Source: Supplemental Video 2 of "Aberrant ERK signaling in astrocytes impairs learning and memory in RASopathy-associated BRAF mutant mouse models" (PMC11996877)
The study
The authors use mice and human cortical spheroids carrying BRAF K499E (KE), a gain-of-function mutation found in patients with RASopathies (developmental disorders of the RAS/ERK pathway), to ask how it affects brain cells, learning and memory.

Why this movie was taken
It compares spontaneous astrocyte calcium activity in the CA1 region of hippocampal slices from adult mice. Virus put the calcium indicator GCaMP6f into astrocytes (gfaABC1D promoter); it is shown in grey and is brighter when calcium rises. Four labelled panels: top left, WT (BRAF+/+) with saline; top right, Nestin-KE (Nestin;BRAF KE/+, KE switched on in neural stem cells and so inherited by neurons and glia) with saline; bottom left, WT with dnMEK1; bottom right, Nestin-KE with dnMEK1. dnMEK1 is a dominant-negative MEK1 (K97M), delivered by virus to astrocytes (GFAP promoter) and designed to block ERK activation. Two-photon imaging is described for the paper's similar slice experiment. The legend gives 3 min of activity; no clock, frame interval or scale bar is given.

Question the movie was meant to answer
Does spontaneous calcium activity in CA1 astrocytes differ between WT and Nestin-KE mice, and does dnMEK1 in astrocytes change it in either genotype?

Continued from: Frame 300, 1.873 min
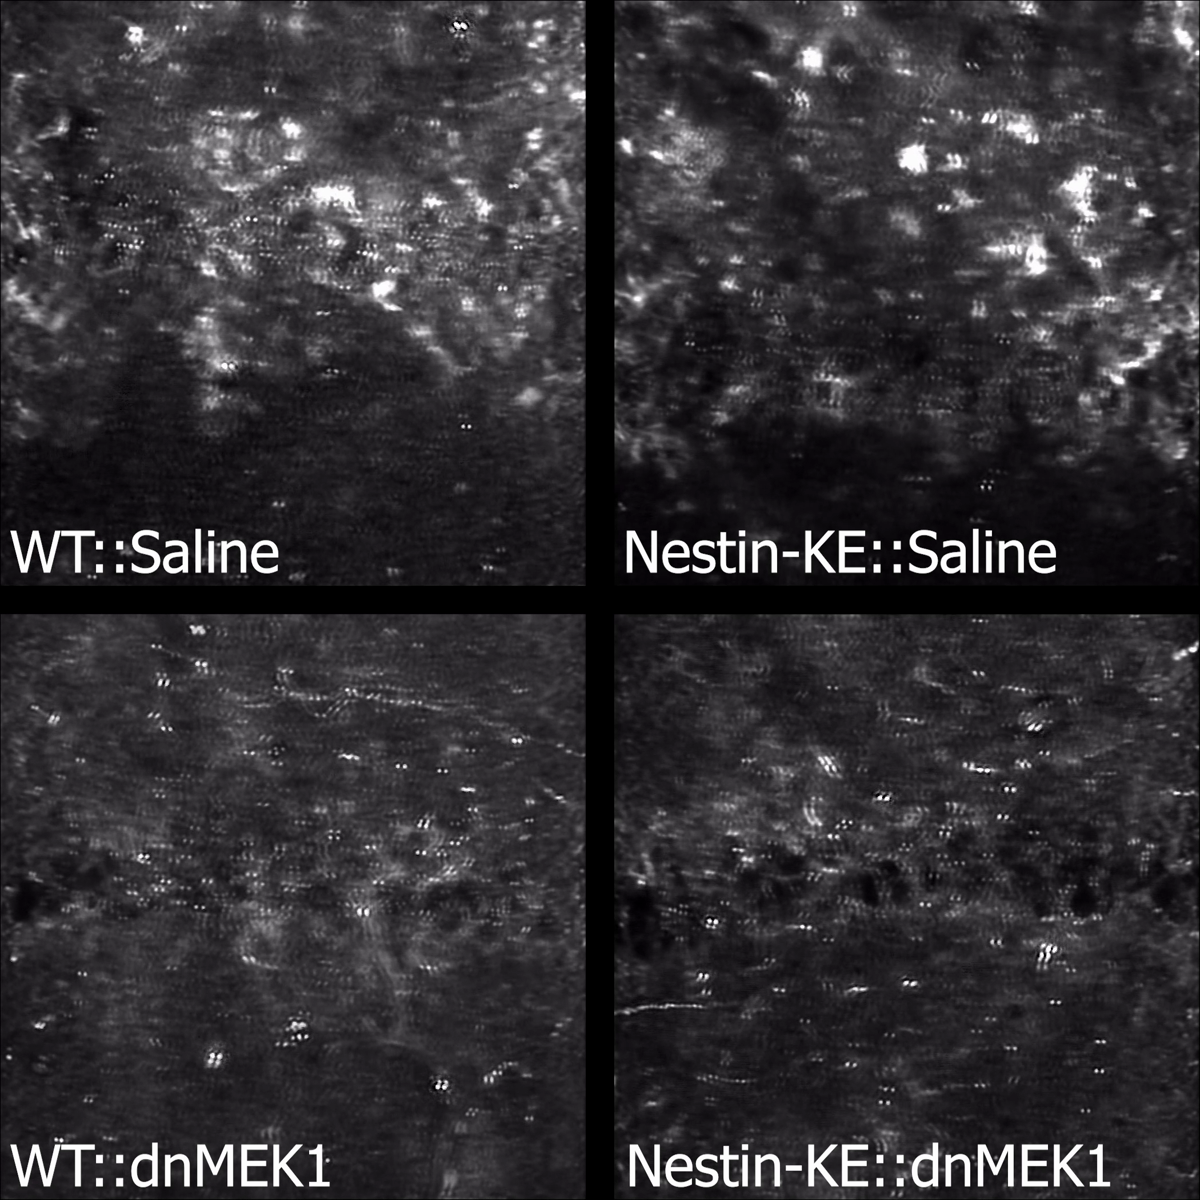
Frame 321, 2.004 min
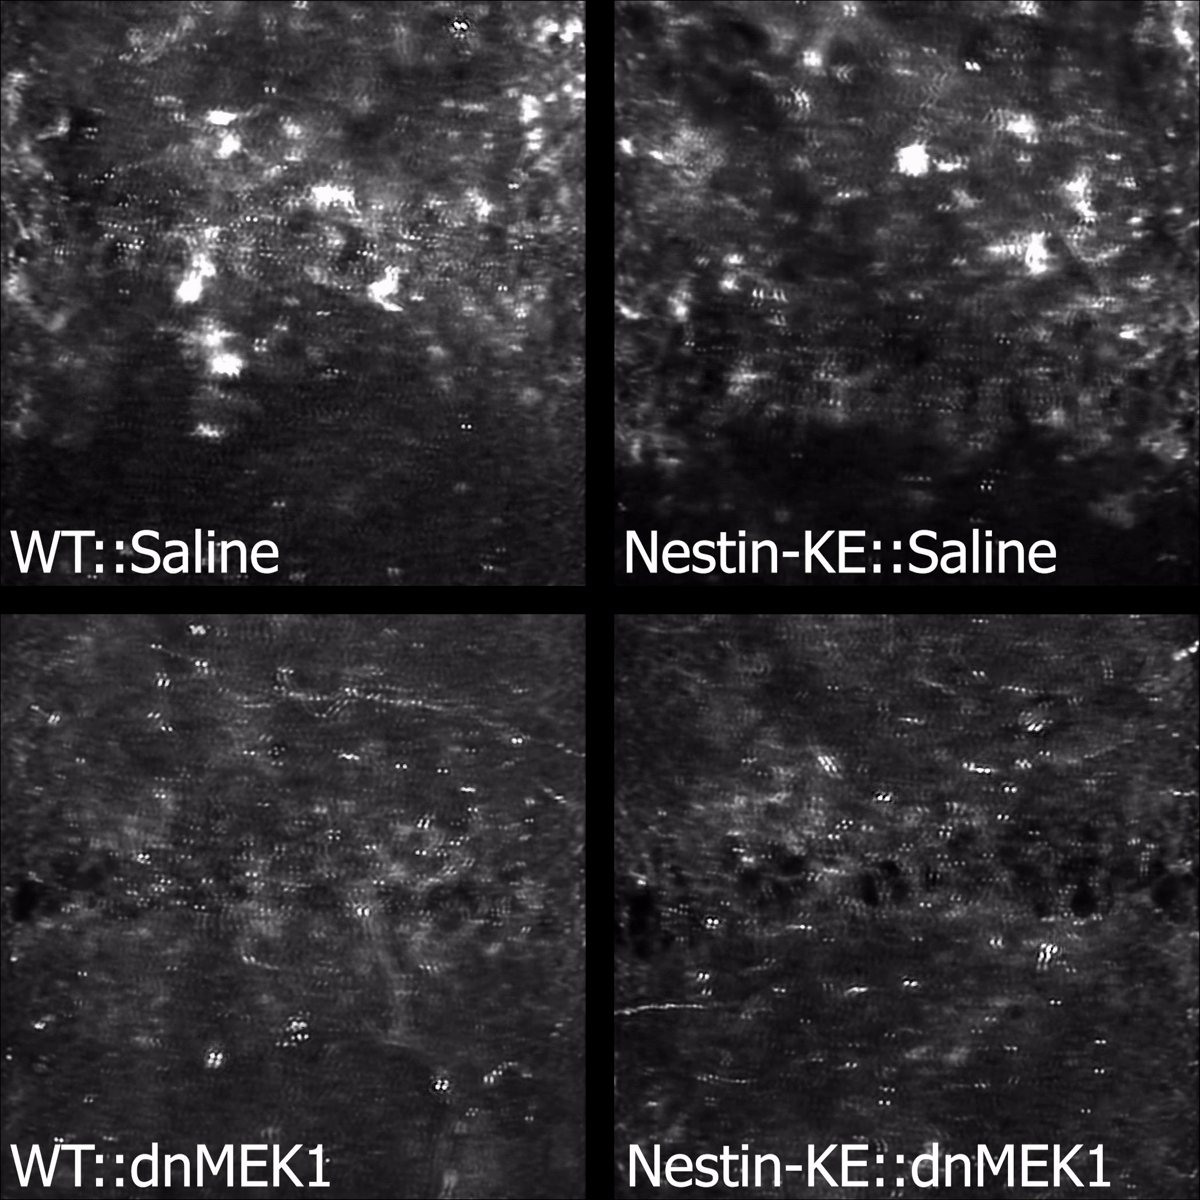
Calcium release now recruits a cluster of astrocyte territories in the WT saline slice. The border patch that had been fading reignites, with two compact sites brightening first. About 1 s later GCaMP6f reports a sharp spot just above them, which spreads upward into a branch over the next 2-3 s. A more distant site starts at nearly the same time as that spot and grows into two lobes, so a single wave moving outward from the border is unlikely. Local spread plus shared transmitter input, or chance, fits better. Meanwhile, the long process at the other border cell clears while its bright body stays high.

In Nestin-KE with saline, the compact cell remains elevated and broadens slightly, but the right-edge process clears and the lobed cell shrinks. Activity in this slice therefore falls while WT rises, showing how much a genotype comparison depends on the window chosen.

WT with dnMEK1 shows no clear new event. Nestin-KE with dnMEK1 adds a faint, elongated rise below its probable pyramidal layer, again weak and local.

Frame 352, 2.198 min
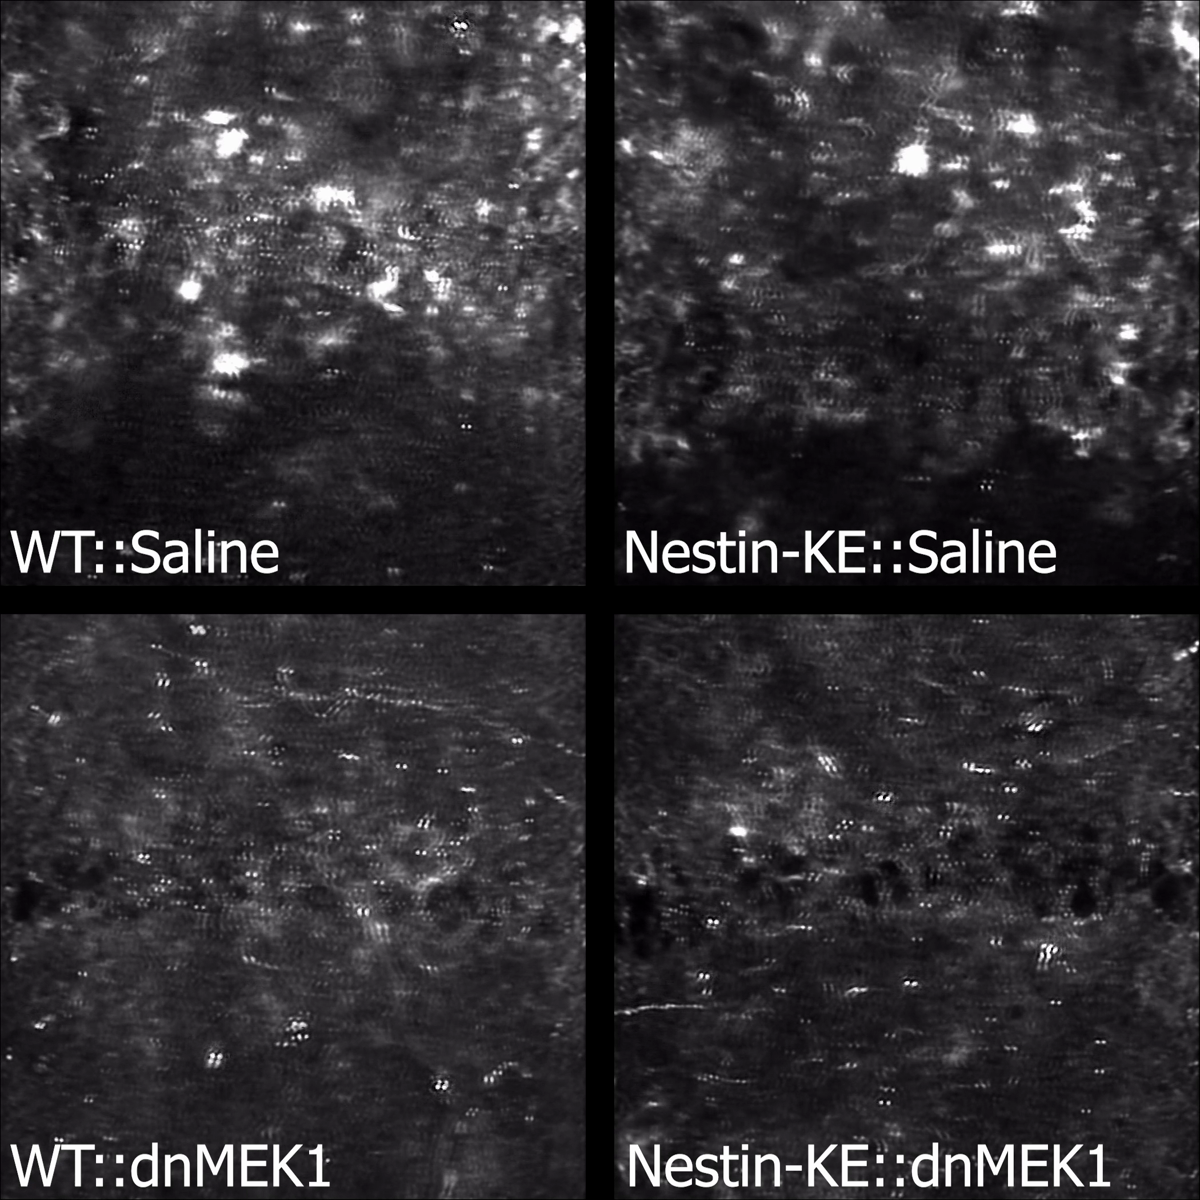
Within one WT saline astrocyte structure, a branch clears calcium and releases it again while its base stays high. The upward branch from the spot above the border patch fades within about 4-6 s, relights as a thin curved process about 4 s later, and fades again by the end. This fits locally controlled release and clearance, perhaps renewed by spread from the base, although separate synaptic inputs could also drive the branch. The border patch stays bright, a compact site appears beside the other border cell, and diffuse signal rises in the dim region.

In Nestin-KE saline, the cell below the lobed one loses its bright core, leaving a side process, while the lobed cell's signal extends into a curved chain. New compact sites appear toward the lower right edge, so activity recovers as it relocates. The compact cell remains elevated.

WT with dnMEK1 fires again along the process beside a probable pyramidal cell body that was active in its branched event about 40 s earlier. The process reaches similar brightness within about 3 s, holds for several seconds and starts to fade as a compact site just below lights up. Recurrent release sites therefore exist with dnMEK1 too. Nestin-KE with dnMEK1 lights one sharp spot in the last 2 s, too late to judge its duration or spread.

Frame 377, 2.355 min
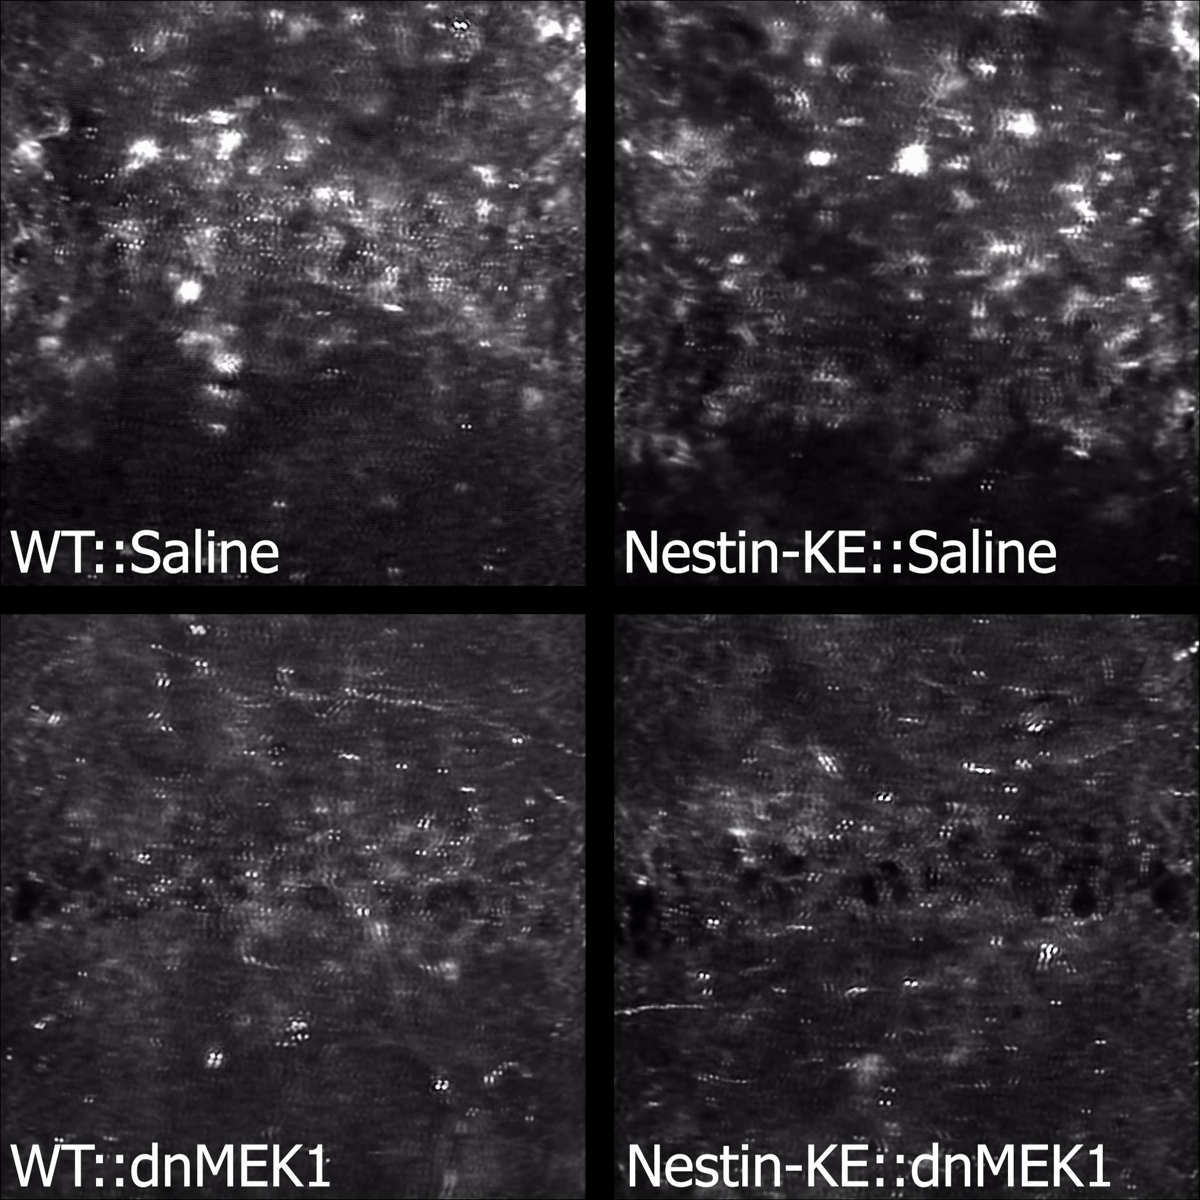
Calcium in the WT saline border territory is clearing from its core while its periphery stays active. The border patch dims over about 5 s, then small sites below it light up one after another and a short branch above brightens. This order fits release moving outward into processes as the core pumps calcium away, though independent microdomains could look the same. The other border cell and the central patch fade as an astrocyte near the top rises and persists.

In Nestin-KE saline, the sites near the lower right edge join into a curved signal that peaks about 3 s in, then breaks into dimmer branches. The compact cell stays high as a spot appears beside it.

Nestin-KE with dnMEK1 now shows wider activity. Its sharp spot lasts several seconds, then fades into a hazy arbor, while two diffuse sites below the probable pyramidal layer rise together. One subsides within about 5 s and the other stays up, so neighbouring sites clear separately. Some spread therefore remains possible with dnMEK1, which tempers my earlier emphasis on weak, local rises. In WT with dnMEK1 a compact site below the pyramidal layer stays high as the process above it dims, and a second compact spot lights up near the end.

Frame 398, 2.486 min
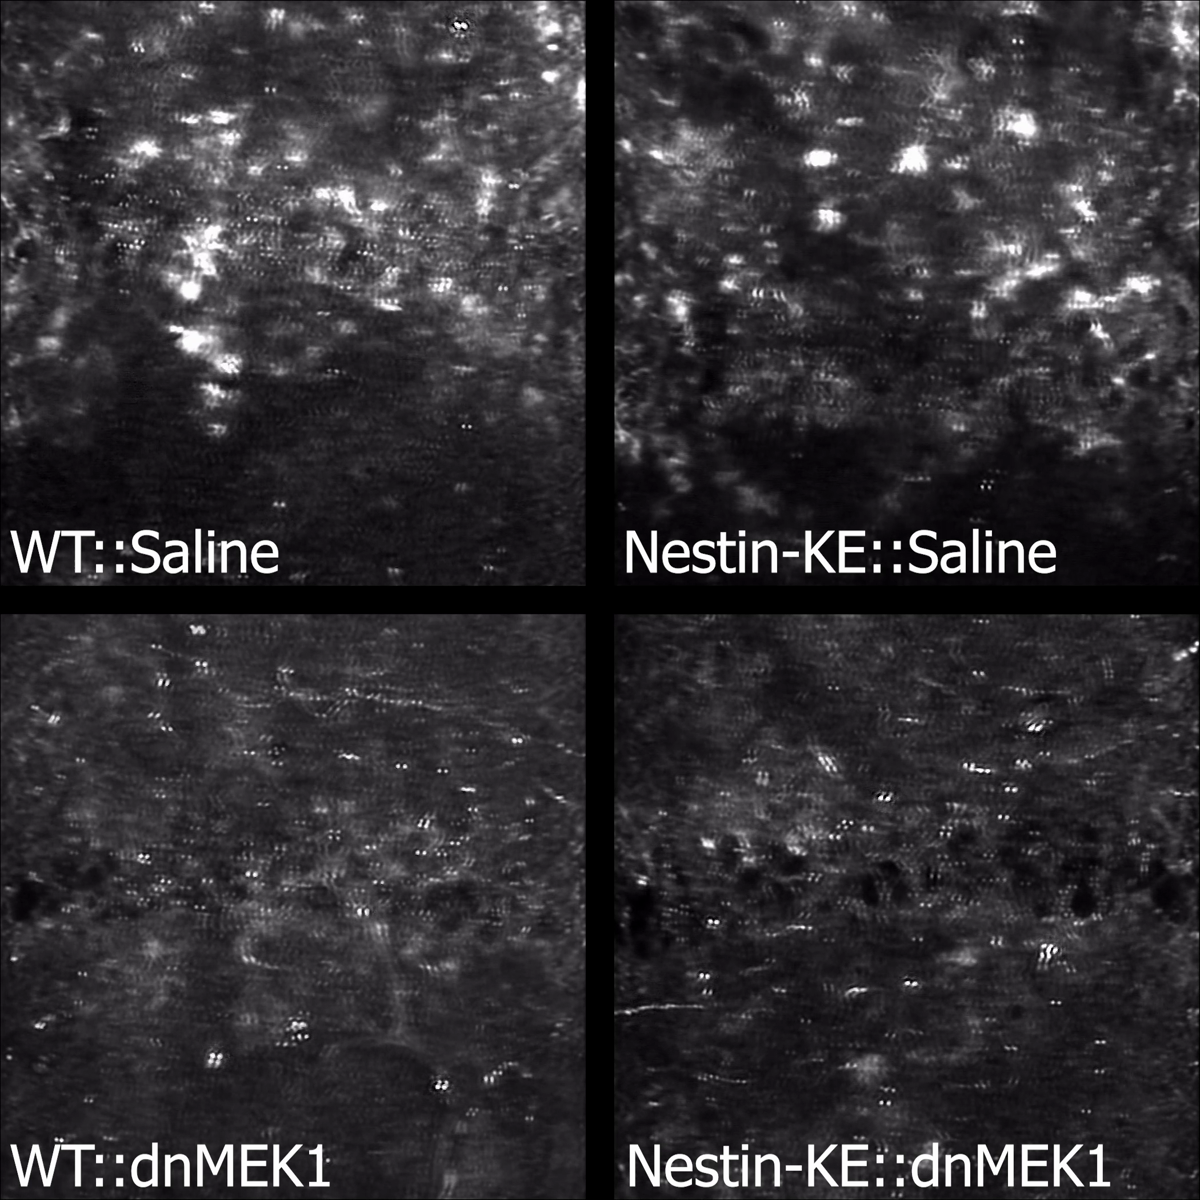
Calcium release restarts in the WT saline border territory, so the clearance I described last time was only a pause. Within about 3 s, GCaMP6f rises on the flank of the border patch and extends into a short pointed process, then stays high. The spot above it starts a branch upward at nearly the same time, and this keeps growing for the rest of the 8 s. The near-simultaneous starts favour a shared trigger or linked processes of one arbor over slow spread from patch to spot. Repeated firing here implies that stores refill within seconds, or that different stores are used.

In Nestin-KE saline, a compact site switches on in quiet tissue and persists, while the long-lasting compact cell shrinks and the right-edge branches brighten again.

WT with dnMEK1 gains faint signal along thin, curving processes, possibly endfeet along a capillary, and a hazy patch starts to rise away from the pyramidal layer. In Nestin-KE with dnMEK1 the sharp spot and its arbor fade, but a new spot fires beside the pyramidal layer and the diffuse site farther below it stays elevated. Both again show fewer and dimmer events than the saline slices.

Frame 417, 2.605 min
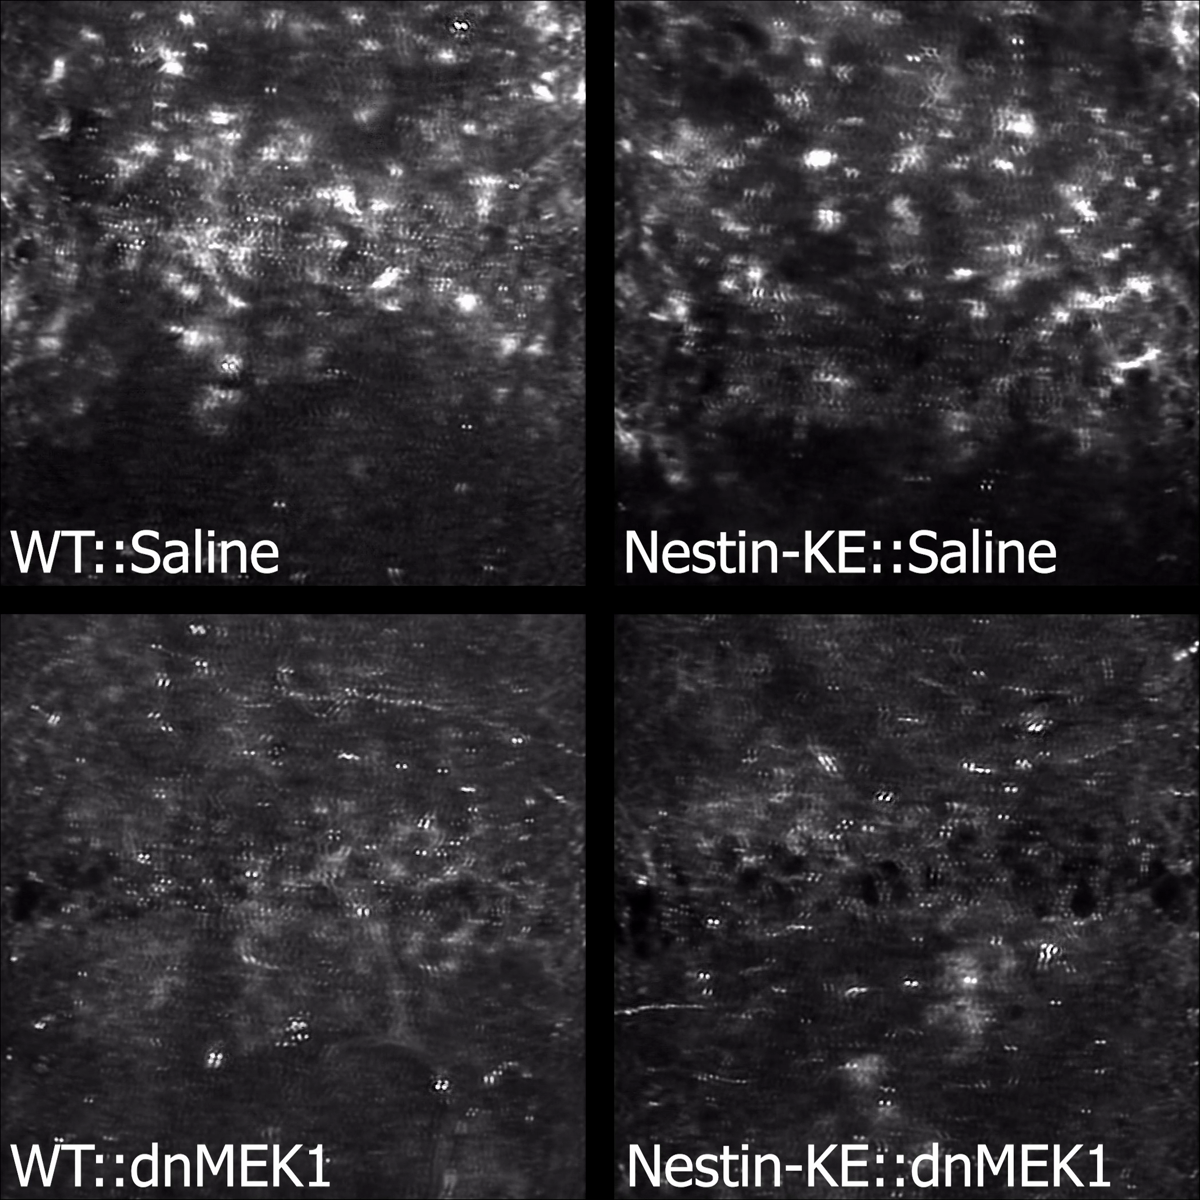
Calcium release in the WT saline border cell fills a branched, star-like arbor. The upward branch keeps widening for the first 2-3 s into arms on several sides and stays high until about 5 s, while the core below it steadily dims; the arbor then starts to fade. This order fits release travelling from the core into the processes of one astrocyte, with the first site recovering first, though a touching neighbour could contribute. A short curved process beside it and an elongated site farther along the border stay lit to the end, and the site near the top that formed a lobed cluster earlier fires again.

In a Nestin-KE astrocyte given dnMEK1, calcium also rises across much of what looks like one arbor. Below the probable pyramidal layer, signal appears within about 3 s and builds into two hazy lobes around a brighter spot, while a smaller site nearby stays up. Spread is therefore possible with dnMEK1, though infrequent here. WT with dnMEK1 shows a hazy patch away from its pyramidal layer that peaks at twice its starting level early on and then clears.

In Nestin-KE with saline, one compact cell fades while its neighbour stays high. The right-edge lower arc fires again within about 5 s, redrawing the ring seen earlier, which suggests a recurrent release site with refilled stores or renewed synaptic drive.

